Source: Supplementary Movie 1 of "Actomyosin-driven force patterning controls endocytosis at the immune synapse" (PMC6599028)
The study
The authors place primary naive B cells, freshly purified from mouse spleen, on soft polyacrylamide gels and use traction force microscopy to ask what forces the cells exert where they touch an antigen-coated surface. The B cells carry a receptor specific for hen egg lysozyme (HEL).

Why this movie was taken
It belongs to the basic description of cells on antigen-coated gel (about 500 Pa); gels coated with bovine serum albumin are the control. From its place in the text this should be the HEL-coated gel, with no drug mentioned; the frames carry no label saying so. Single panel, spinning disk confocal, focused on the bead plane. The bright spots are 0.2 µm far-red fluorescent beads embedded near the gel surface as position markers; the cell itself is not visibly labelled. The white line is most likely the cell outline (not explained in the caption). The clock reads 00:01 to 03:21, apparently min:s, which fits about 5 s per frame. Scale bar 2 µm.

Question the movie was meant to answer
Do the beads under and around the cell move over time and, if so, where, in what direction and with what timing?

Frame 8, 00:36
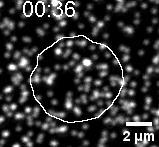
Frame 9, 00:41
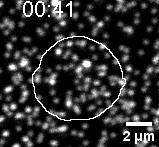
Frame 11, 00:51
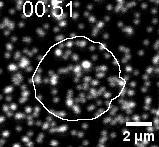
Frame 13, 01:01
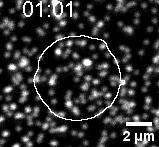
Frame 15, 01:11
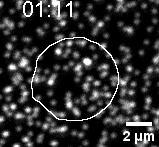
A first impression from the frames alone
Both pulses may run in the same order: the lower contact leads and the upper left lags, in loading and in the second release. Seen: in pulse 1 the beads below centre rise first (00:31-00:36), the rest converge by 00:41-00:46, and the upper-left beads still move inward to 00:51. In pulse 2 the lower beads do most of their move by 01:41 and then hold, while upper-left and right-hand beads continue to 01:46-01:51. In the second release a lower-centre bead slips outward by 02:01, whereas the upper-left row still moves outward at 02:51-02:56. Inference: the contraction may be initiated on one side and cross the synapse as a slow wave (several µm in roughly 10-15 s) instead of rising everywhere together. That would suggest a persistent polarity in actomyosin or signalling. With 5 s sampling, motions near the noise and only two cycles, chance ordering remains possible.

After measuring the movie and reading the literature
B-cell pulses show no crossing wave
In the one cell and two squeezes that could be tracked bead by bead, the B cell pulls on the gel from all sides within a few seconds, with no repeatable lower-to-upper-left order.

The question was whether contraction starts on one side of this B-cell contact and crosses it as a slow wave, in the same order in two pulses. If so, the synapse would carry a lasting polarity. The tests this needs (a timing gradient in each pulse, its repetition, and recurrence in other cells) all came out against it. Sampling at 1 s, a calcium reporter and centrosome position are unavailable.

The pulses are strong. Beads move inward by about 0.2 µm on average at 00:46-00:51 and again at 01:46-01:56, while beads outside barely move. Half-rise times differ between beads by about 2 s. Upper-left beads lag lower beads by 1.0 s in pulse 1 and 2.2 s in pulse 2; both are compatible with zero, though of the same sign, and pulse 2 reverses with a broader choice of regions. So the claimed order is significant in 0 of 2 loadings. In the one second release the lower beads tend to be later, opposite to the claim. The gradient along the claimed axis is 0.01 and 0.06 s/µm. A 12 s crossing delay injected into simulated tracks gave 1.5-1.7 s/µm in the rises and was detected. Bead order in one pulse does not predict the next (rho 0.06; joint p 0.54).

Some details are true: one lower-centre bead is moving at 00:36 and another eases back by 02:01. Neighbours contradict them. Amplitude probably helped the impression (inference). The time a bead passes 0.8 px falls with how far it moves (rho about -0.7), whereas half-rise time does not. Lower beads moved further in pulse 1 and seemed earlier; in pulse 2 both reversed, though these regional differences are not significant.

Supplementary Movie 3 is the same cell in the same minutes (IoU 0.959 at zero offset, area correlation 0.997). Its stress rises within about 4 s in 7 of 8 sectors in each pulse, with a different late sector each time. Fig. 3c appears to show the second pulse, rising all round. In two other cells, sector lags do not persist between halves of the recording.

One weak lead remains. In Movie 3, myosin II seems to rise earlier on the left and bottom than on the right in both pulses (joint p 0.012 at one level, 0.06 at another). It was found after looking, uses a lenient test, lies on another axis, and has no counterpart in the beads.

Delays under about 3 s cannot be resolved, and one cell says nothing about B cells in general. The paper already calls these contractions global, which fits.

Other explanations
1. Slow wave, lower side to upper left, same order in loading and release over 10-15 s (about 3%). For: one lower bead moving at 00:36, one easing by 02:01. Against: all-bead gradient CIs exclude the injected 1.5 s/µm, the second release runs the other way, no carry-over between pulses.
2. Small real lower lead of 1-3 s in loading, below resolution (about 9%). For: 1.0 and 2.2 s at half-rise, same sign. Against: both CIs include zero; pulse 2 reverses with the region split of; vanishes at 90%.
3. Myosin II order on another axis (left and bottom early, right late; about 6%, compatible with the main explanation). For: late direction 9-18 degrees in pulse 1 and 336-345 in pulse 2, amplitude 2.5-7.5 s; joint permutation p 0.012 (30% level), 0.06 (50%). Against: post hoc, smooth sectors make the permutation lenient, rank correlations p 0.14-0.65, right side persistently bright, no such gradient in beads.
4. Drift, focus or outline artefact producing the pulses: excluded; far beads stable, sharpness nearly constant, outline inpainted before tracking.

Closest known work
PMC6599028 (source, passages opened): same cell and pulses, called global; no order reported. Nothing new is left beyond a bead-level check that agrees with 'global' for two pulses of one cell.
PMC8666840 (passages opened, Dictyostelium): oscillatory cells whose basal actin wave reaches the whole perimeter simultaneously, against fan-shaped cells with a persistent travelling wave. Same: traction with cytoskeletal imaging, synchronous versus directional. Differs: migrating amoeba.
PMC9000090 (passages opened): model of pulsatile contractions and travelling actomyosin pulses; either outcome possible; no B cell data.
PMC7049817 (T-cell synapse tension and symmetry) and PMC11378572 (mast cell actin waves): search openings only, not opened.

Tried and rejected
First tracker, without outline removal, lost several beads next to the line; replaced by inpainted, sequential tracking with a correlation threshold. First sector analysis of Movie 3 used a wrongly segmented outline and centre; redone in a check. Nearest-peak linking of dim bead (66,57) does not return to baseline and was not used. The upper-left amplitude in a check was not a number because of one lost bead; redone in a check. Frozen label frames of Movie 3 were removed before timing. Not possible here: 1 s sampling, a calcium reporter, centrosome position, many cells.

